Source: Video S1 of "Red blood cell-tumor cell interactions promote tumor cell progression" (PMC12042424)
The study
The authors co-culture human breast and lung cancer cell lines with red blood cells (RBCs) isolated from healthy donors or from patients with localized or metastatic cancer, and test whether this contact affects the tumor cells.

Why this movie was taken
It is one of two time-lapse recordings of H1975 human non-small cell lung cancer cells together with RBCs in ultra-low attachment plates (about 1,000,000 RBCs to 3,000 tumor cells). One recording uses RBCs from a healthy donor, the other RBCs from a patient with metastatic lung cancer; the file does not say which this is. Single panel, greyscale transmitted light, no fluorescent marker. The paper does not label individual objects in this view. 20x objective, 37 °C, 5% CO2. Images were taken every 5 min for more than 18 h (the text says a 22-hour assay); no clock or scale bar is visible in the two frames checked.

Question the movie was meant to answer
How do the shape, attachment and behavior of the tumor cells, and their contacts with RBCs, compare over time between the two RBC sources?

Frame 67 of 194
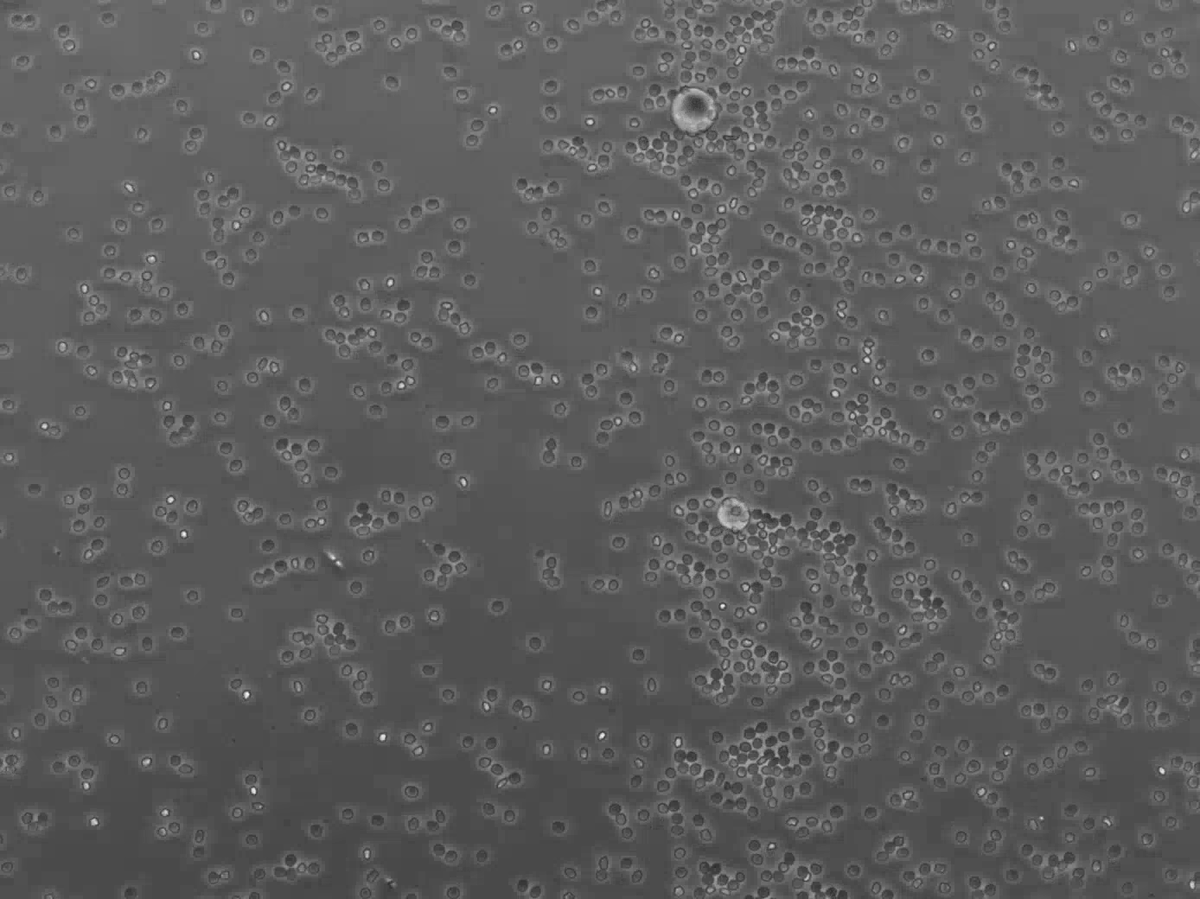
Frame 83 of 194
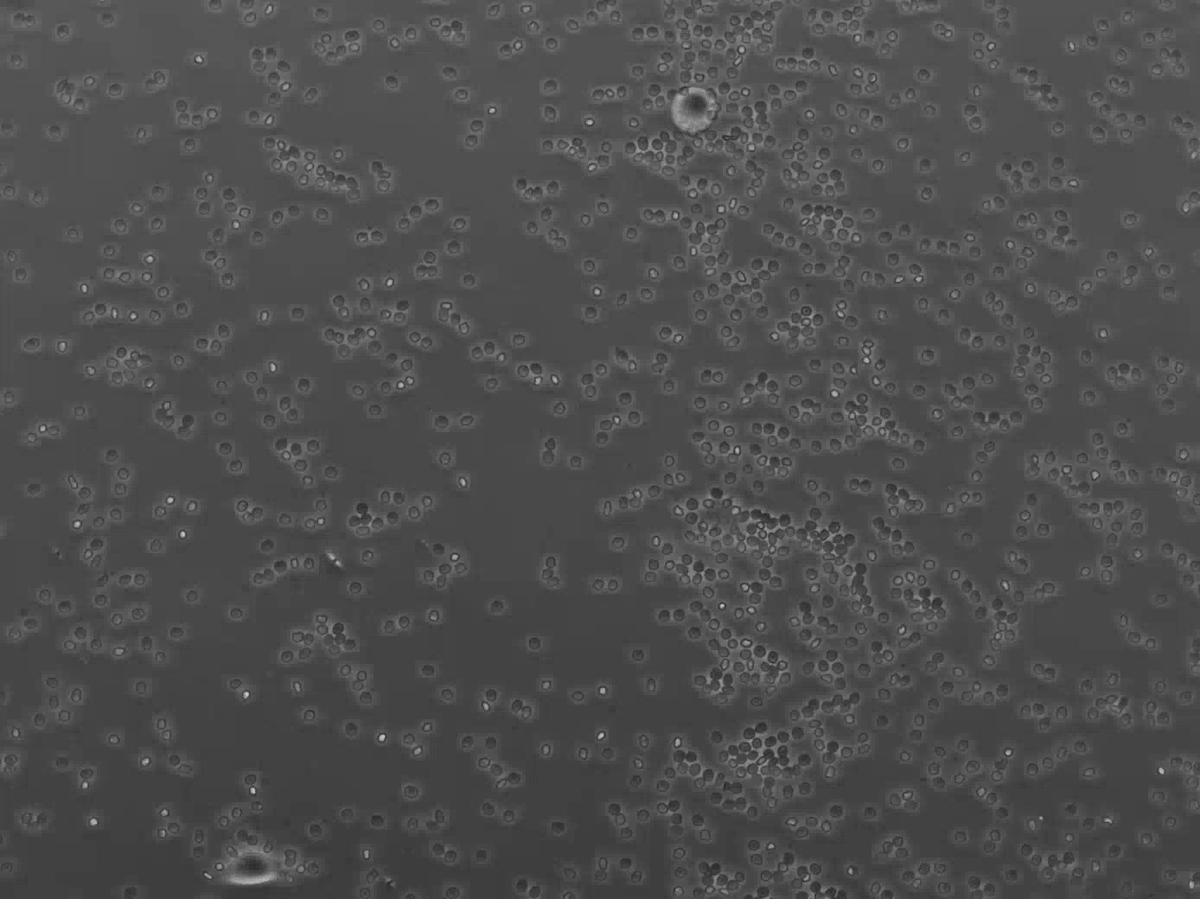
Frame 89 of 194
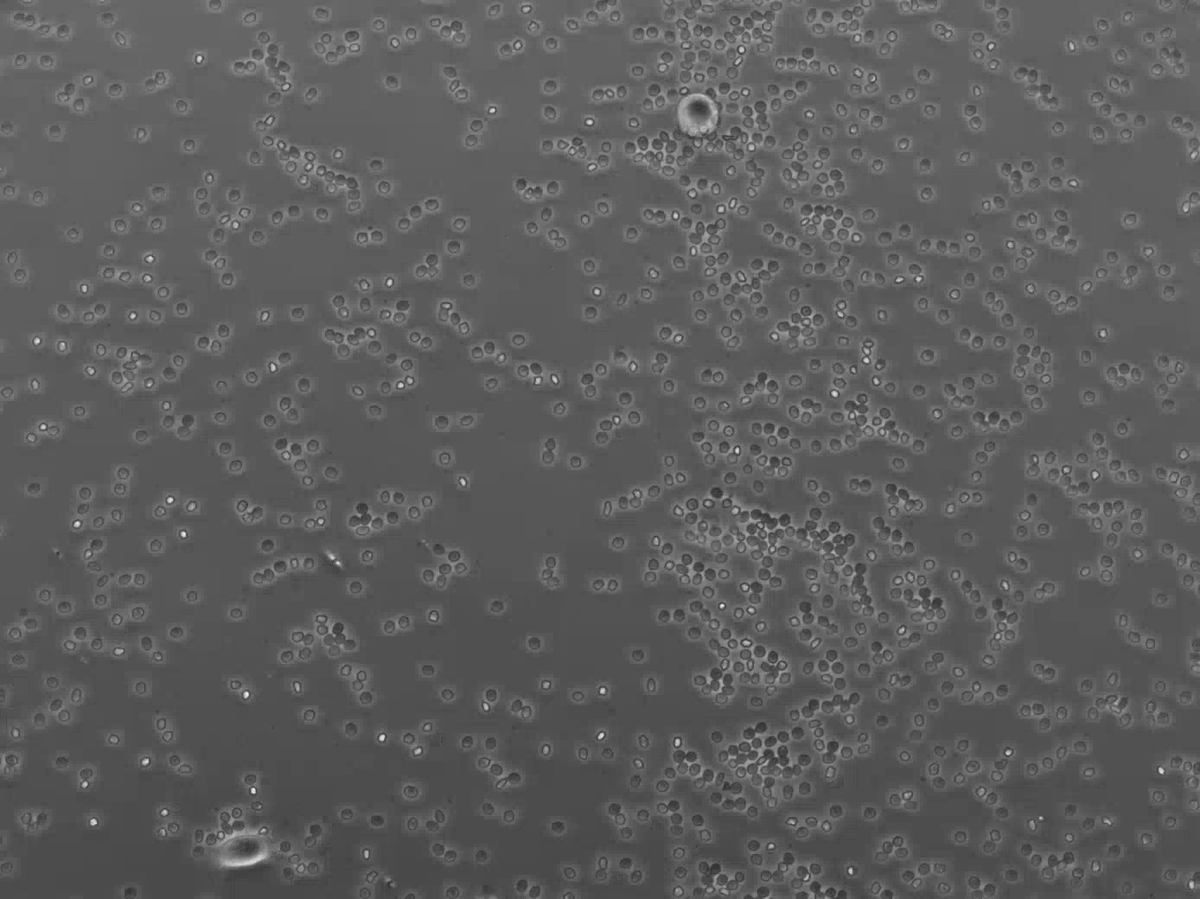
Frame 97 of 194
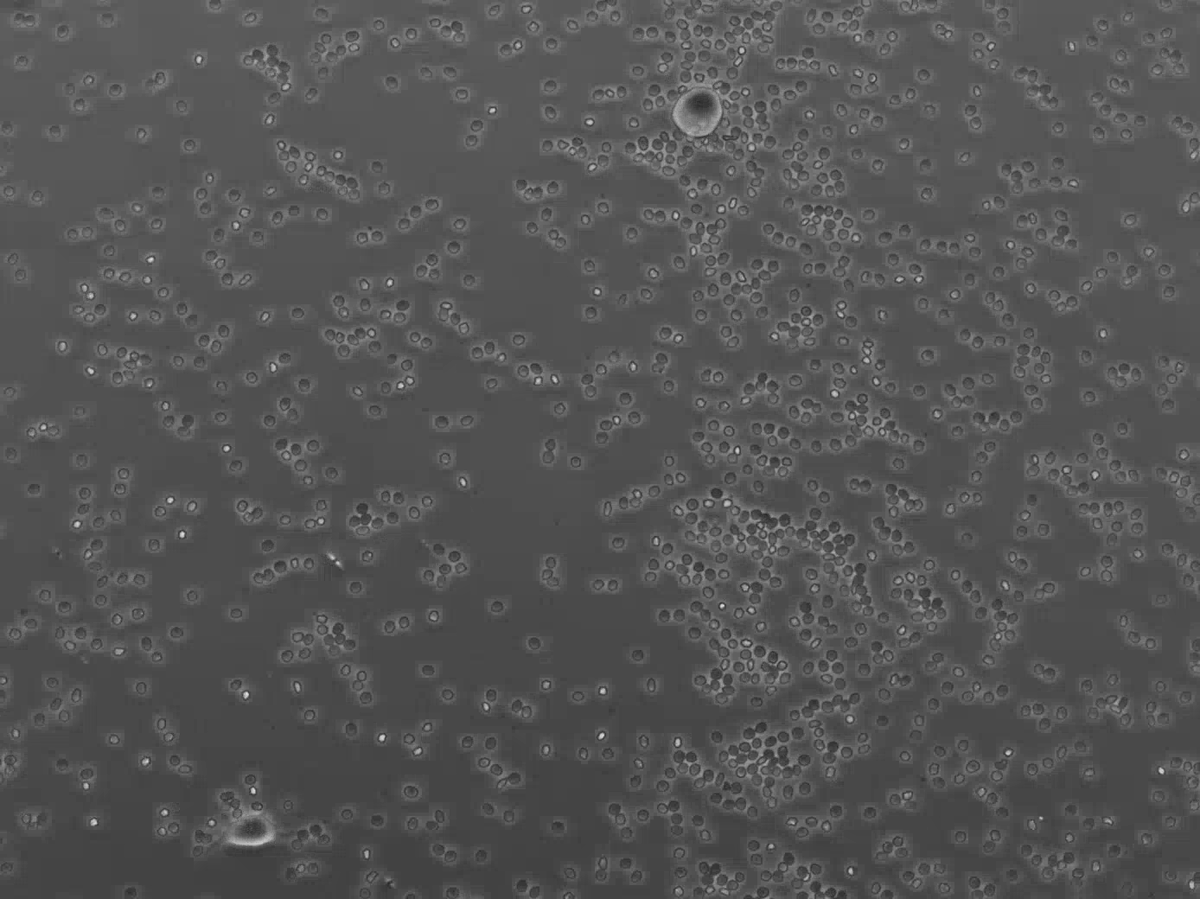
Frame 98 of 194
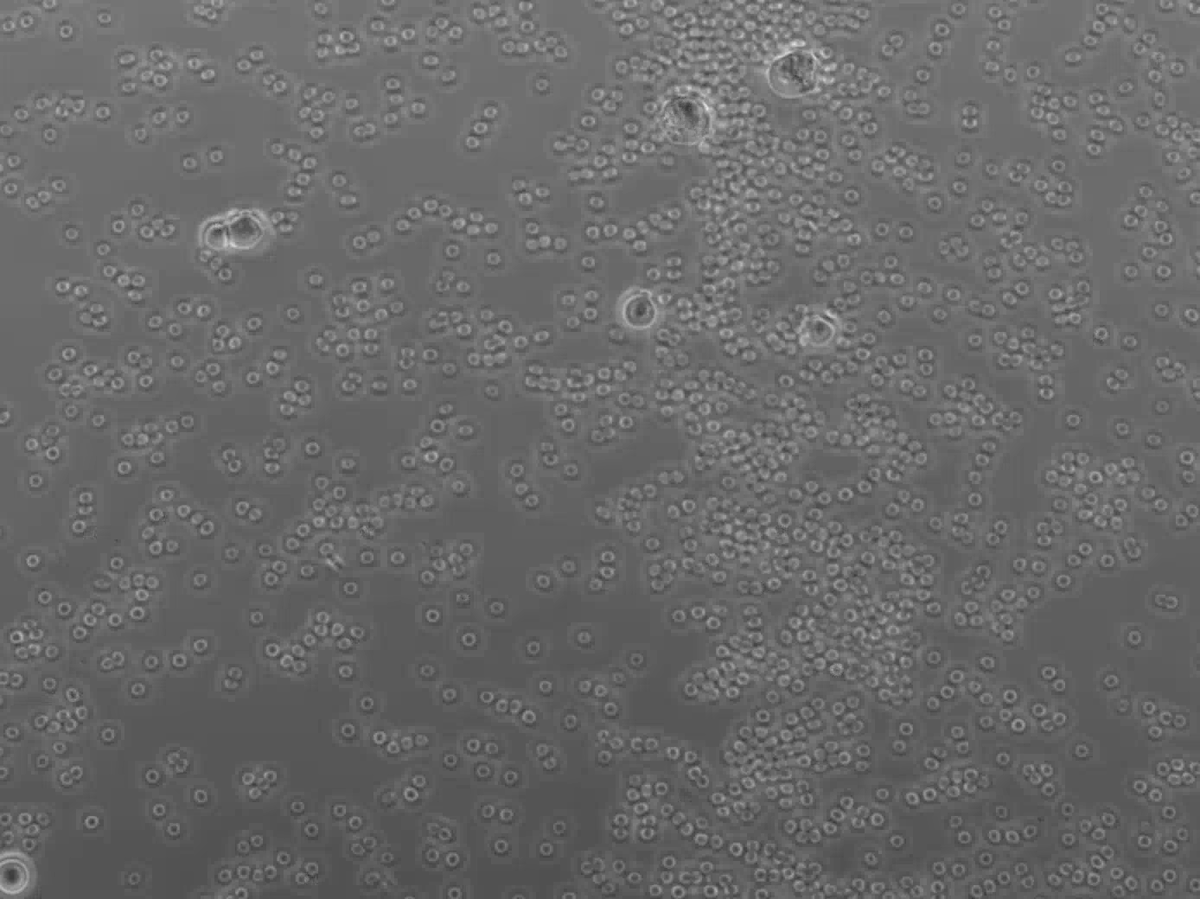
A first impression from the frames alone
A late-arriving tumor body advances slowly and polarized over an ultra-low attachment floor, displacing RBCs. Seen: it is elongated, with a thick bright rear and a thin margin on the leading side. It advances steadily by about an RBC diameter every several frames while most RBCs elsewhere are fixed, and RBCs bordering it change place. Earlier tumor bodies were round and moved in fast bouts that fit drift. Inference: this is probably crawling or spreading, so some cells gain traction on a surface that should deny it. The floor, matrix the cell made, or RBC-derived material could supply the grip. It is one cell, and part of the body lies outside the field.

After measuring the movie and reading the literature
One tumor cell crawls among healthy-donor red cells
In the recording the paper uses as its healthy-donor "no change" example, one lung cancer cell appears about three hours after the published 11-hour snapshot, flattened and fan-shaped, and advances steadily across the supposedly non-stick floor through settled red blood cells.

No test in this material shows what drives the cell or what it holds on to: there is no inhibitor, no adhesion stain and no red-cell-free well. The claim concerns one cell among roughly 11-13 tumor bodies seen by eye, and one of only three that can be judged late in the recording.

For that one cell the first reader was right. A flattened cell enters at the lower edge with a convex thin front and a thick bright rear. The file replays the same recording at another focus and the cell makes the same journey. Its body advances about 3.0 pixels per frame in a straight line, one red-cell width per three frames, slowing towards the end, while the field shifts 0.15 pixels or less. Its path is emptied: four of five red-cell detections there changed, against none of five before it came, and a swept box dropped from 9-10 detections to one.

Three measurements temper this. Outside the path, red cells changed no more than before its arrival (one of five within 25 pixels both times), so shoving at the flanks is seen only by eye. Red cells elsewhere were not wholly fixed earlier on. A stalled round tumor body creeps at about 2 pixels per frame, so speed does not rule out drift. What favours crawling is the lasting polarity aligned with travel, the even advance, the emptied path, and the contrast with free bodies that move in bouts of tens of pixels. I put crawling at about 88%.

The paper identifies the movie. Its Fig. 1E healthy-donor panel, labelled 11 h, is this field at about frame 56, implying about 12 min per stored frame; the crawler appears near 14 h. The text says cells change with patient red cells but not with healthy-donor ones. The patient movie starts with round cells and has many flattened ones by frame 57.

This does not overturn the paper. Fig. 1D and 1F already give healthy-donor co-cultures a minority of changed cells and show small protrusions in unprimed cells; the supplement text, read to the end, adds nothing on the time-lapse. The nearest work outside is the classical link between fan shape and intermediate adhesion in keratocytes. What is left is a single dated example, in the control movie, of the form it is shown to lack at 11 h. Scoring all three healthy-donor recordings to the end beside red-cell-free wells would say whether it matters.

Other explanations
1. Passive drift or dragging of a loosely held, deformed cell (about 8%). For: a free round body and a loose RBC move in the same general direction, up and right, and a stalled body creeps about 2.1 px/frame (sideways, 0.2 px/frame vertically; near localisation jitter). Against: free bodies go in bouts of about 17-104 px/frame (round body) and 19-33 px/frame (loose RBC) with stalls; none of them is flattened or polarised; the round body at the top stays within about 5 px over frames 168-194.
2. Dying cell (about 3%). Against: sharp outline for about 5 h; the body near (517,730), which breaks down in frames 68-88, looks grainy and fades.
3. Stage, focus or splice artefact (below 1%): checks.
4. As to cause: healthy-donor RBCs bringing about the attachment (about 10-15%) against background spreading; no RBC-free movie exists, and Fig. 1F shows small protrusions in unprimed H1975.

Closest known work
Nearest, opened: PMC12042424 (source). Same cells, same floor, same cell form, reported as a patient-RBC effect with a healthy-donor minority in Fig. 1D and 1F. What is left as new: one dated, tracked crawler in the healthy-donor movie itself, after the published snapshot.
PMC3086868 (opened, passages): keratocytes are small and round at low adhesion, fan-shaped with steady protrusion at intermediate adhesion; same link of shape to grip, different cell and defined surface.
PMC5039689, PMC9563996 (not opened, abstracts): fan-shaped migration in other cells. PMC11242806 (not opened, abstract): Lu/BCAM on RBCs, an untested possible grip.
Nothing closer came up in seven searches.

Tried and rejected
Claim that RBC displacement spreads beyond the cell's own path: not supported by the one-per-RBC test (1 of 5 within 25 px, same as before arrival), so it is kept only as seen by eye. Speed as proof against drift: dropped, because a stalled body creeps at about 2 px/frame. Darkest-point tracking in pass 1 jumped between objects and was replaced by the rear track. Automatic linking of transient RBCs was dominated by flicker. Automatic counting of tumor bodies picked up RBC clusters, so the 11-13 count is by eye. The body touching the lower edge near x=480 is not counted as spread. The body that vanishes near (517,730) looks like breakdown, though flattening beneath RBCs is not excluded. Figure scale bar not used: its label does not fit RBC size.

